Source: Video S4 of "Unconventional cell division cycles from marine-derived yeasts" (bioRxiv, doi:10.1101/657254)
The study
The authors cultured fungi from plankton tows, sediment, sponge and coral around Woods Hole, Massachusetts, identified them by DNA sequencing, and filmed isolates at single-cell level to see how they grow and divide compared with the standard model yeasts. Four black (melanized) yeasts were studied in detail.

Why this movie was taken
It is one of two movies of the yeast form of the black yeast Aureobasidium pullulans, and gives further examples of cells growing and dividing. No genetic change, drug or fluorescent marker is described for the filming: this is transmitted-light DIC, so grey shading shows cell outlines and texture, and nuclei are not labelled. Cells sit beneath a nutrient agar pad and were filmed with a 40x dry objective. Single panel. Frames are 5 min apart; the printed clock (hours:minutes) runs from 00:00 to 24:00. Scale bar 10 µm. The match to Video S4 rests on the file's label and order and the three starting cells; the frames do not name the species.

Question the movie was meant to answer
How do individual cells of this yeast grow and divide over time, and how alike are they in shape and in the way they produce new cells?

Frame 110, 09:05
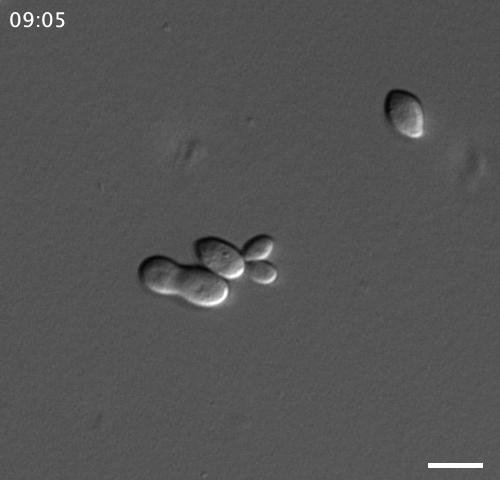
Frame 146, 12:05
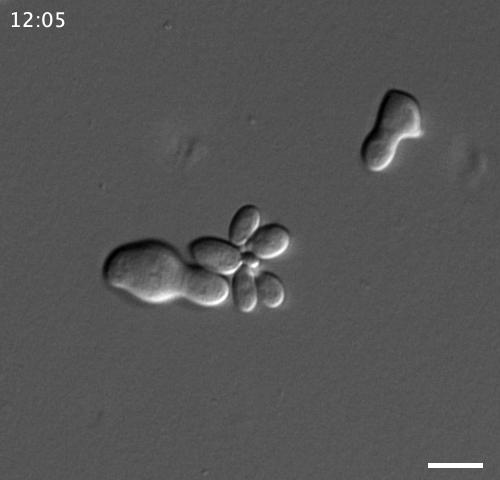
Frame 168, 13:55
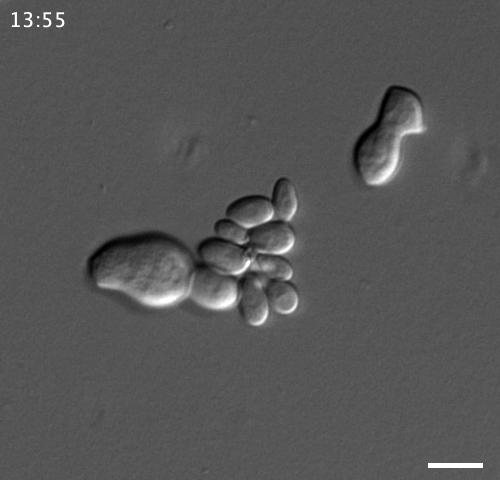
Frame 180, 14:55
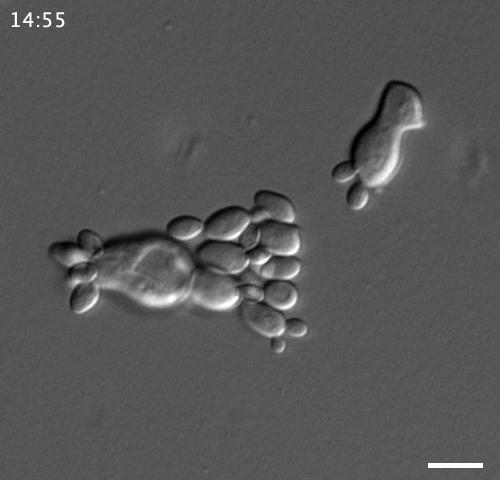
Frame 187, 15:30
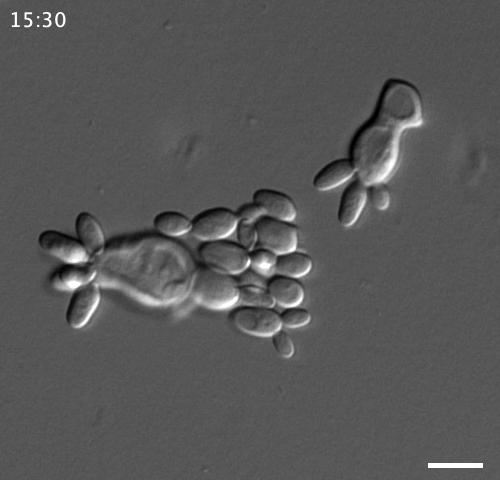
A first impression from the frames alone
One culture uses two routes: export growth at once, or build a broad lobe and then bud in a batch. Seen: the tapered founder makes two narrow-necked buds by 07:35 and repeats at the same pole while barely enlarging. Its contacting neighbour starts a broad lobe at about the same time, grows for over six hours, then makes at least six buds. The lone founder repeats the lobe route on a smaller scale with three buds in its first round. Inference: early wide or narrow polarity patches, or a different starting state (nuclear number, age, previous budding), could set the route. Multi-budding is known for this species; what sends siblings or neighbours down different routes in one environment is not explained by the background.

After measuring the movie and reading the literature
Some black-yeast cells build a lobe before budding
Of three starting black-yeast cells filmed together, one made pairs of small buds at once and two first pushed out a body-wide lobe and budded from its tip hours later; in one of those two the lobe was walled off before it budded, and the rest of that cell then budded normally from its other end.

Why these cells differ cannot be tested in this movie: nuclei, polarity proteins and birth history are invisible, and only four founders of Aureobasidium pullulans are available, three here and one in Video S3.

The visible contrast is real. The tapered founder makes two narrow-necked buds at 07:30-07:40 and repeats at the same pole about every 2-2.5 h. Two of three founders instead make a broad lobe. The touching neighbour pushes out a pole about 5 um wide from the same time and makes its first tip buds at 14:05. The isolated founder makes a similarly wide lobe from about 10:30 and gives three buds after about 14:30.

'Two routes' needs correction. In the neighbour, a straight wall forms across the lobe base at 12:00-12:10 and persists, so its five to six tip buds come from beyond that wall about two hours later. The basal part then makes a narrow bud from its opposite end, tracked frame by frame. This cell therefore used both kinds of outgrowth. In the isolated founder the same test finds no lasting wall, only vacuole edges, and both halves lyse together. So 1 of 2 lobes is septate and the two are not clearly the same event. In Video S3 the founder swells as an oval for over seven hours and buds narrowly without a lobe.

Several measurements go against a simple plasticity reading. Wide and narrow necks show nothing between them in the few measured, and daughters in the legible cluster make narrow outgrowths only. Both lobed founders started smaller (32 and 33 um2) than both unlobed ones (45 and 47). Four cells can separate that way by chance, and the lower cell had reached the tapered cell's area before it lobed, but a starting-state cause remains open. Both lobed founders also broke down first; the tapered founder and many progeny followed, so stress is not excluded.

The preprint captions this movie as variable morphology, plots a pseudohyphal class of about 5%, and says it is unclear which cells become mothers. Its Fig. 2 scheme gives septum-then-buds to Hortaea, and to A. pullulans only an oval mother with buds. Later work reports enlargement without budding or cytokinesis in A. pullulans, more buds from larger mothers and septate swollen cells. What is left is one septate lobe that buds on both sides of its wall, beside one lobe without a detected wall: a new example of a known kind, with two relevant papers unread.

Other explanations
1. Starting state, such as small size, age or nuclear number, sets the first outgrowth (0.22). For: both small founders lobed (2 of 2), both larger did not (2 of 2). Against: four cells would separate this way often by chance (2 of 6 arrangements, either direction); the lower founder had reached the tapered cell's area when it lobed; it later budded narrowly, so any such state is temporary. Not excluded.
2. Stress or a wall defect under the sealed pad (0.10). For: both lobed founders (2 of 2) broke down before the tapered one. Against: lobes began about 7-12 h before breakdown and grew and budded; tapered founder and many progeny also collapse. Not excluded.
3. Contact or confinement (0.02). Against: the isolated founder lobes, the touching tapered cell does not.
4. Focus artefact or cell mix-up (0.01). Against: continuous 5-min tracking; the wall persists for hours.

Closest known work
Nearest: the source preprint 10.1101/657254 (opened), same movie, multi-budding, irregular mothers and a PH class. Left as new: timing of a wide septate outgrowth followed by budding on both sides of the wall in 1 A. pullulans cell, beside 1 non-septate lobe.
PMC10512279 (passages opened): Hortaea werneckii septates then buds from both poles; pseudohyphal septation at low density without salt; cites Goshima 2022 on density. Same sequence; different species.
PMC13131616 (passages opened): A. pullulans mothers can enlarge without budding or cytokinesis (citing Petrucco 2025). Same: delayed budding. Differs: no lobe or septum in the passages read.
PMC12247967 (opened in part): mothers vary >70-fold in volume; larger ones have more nuclei and tend to make more buds. Fits a bigger batch from a bigger body; does not address the lobe.
PMC9410427 (passages opened): yeast-like cells become swollen and later septate swollen cells. Differs: bulk culture, pH.
PMC11838232 (passages opened): general statement of plasticity.
Not openable: PMC11211067, PMC11064466. Goshima 2022 and Petrucco 2025 were not found, so absence from print is not established.

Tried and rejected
Area at divergence decides: not supported, lower and tapered were similar at 07:25 (64 vs 60 um2).
Starting size decides: NOT rejected. Re-measured with one threshold, S3 starts at ~47 um2, so both non-lobed founders started larger (45, 47) than both lobed ones (32, 33). This corrects my first version, which had used a looser S3 mask.
Contact decides: rejected, the isolated cell lobes.
Septum in the lone founder: not detected; a faint or tilted wall could be missed in DIC.
Breakdown only in lobed cells: rejected, though they went first.
Basal bud belongs to a neighbour: rejected by frame-by-frame tracking.
Watershed split failed before ~f45; an elliptical split was used.
Exact count of tip buds: not possible.

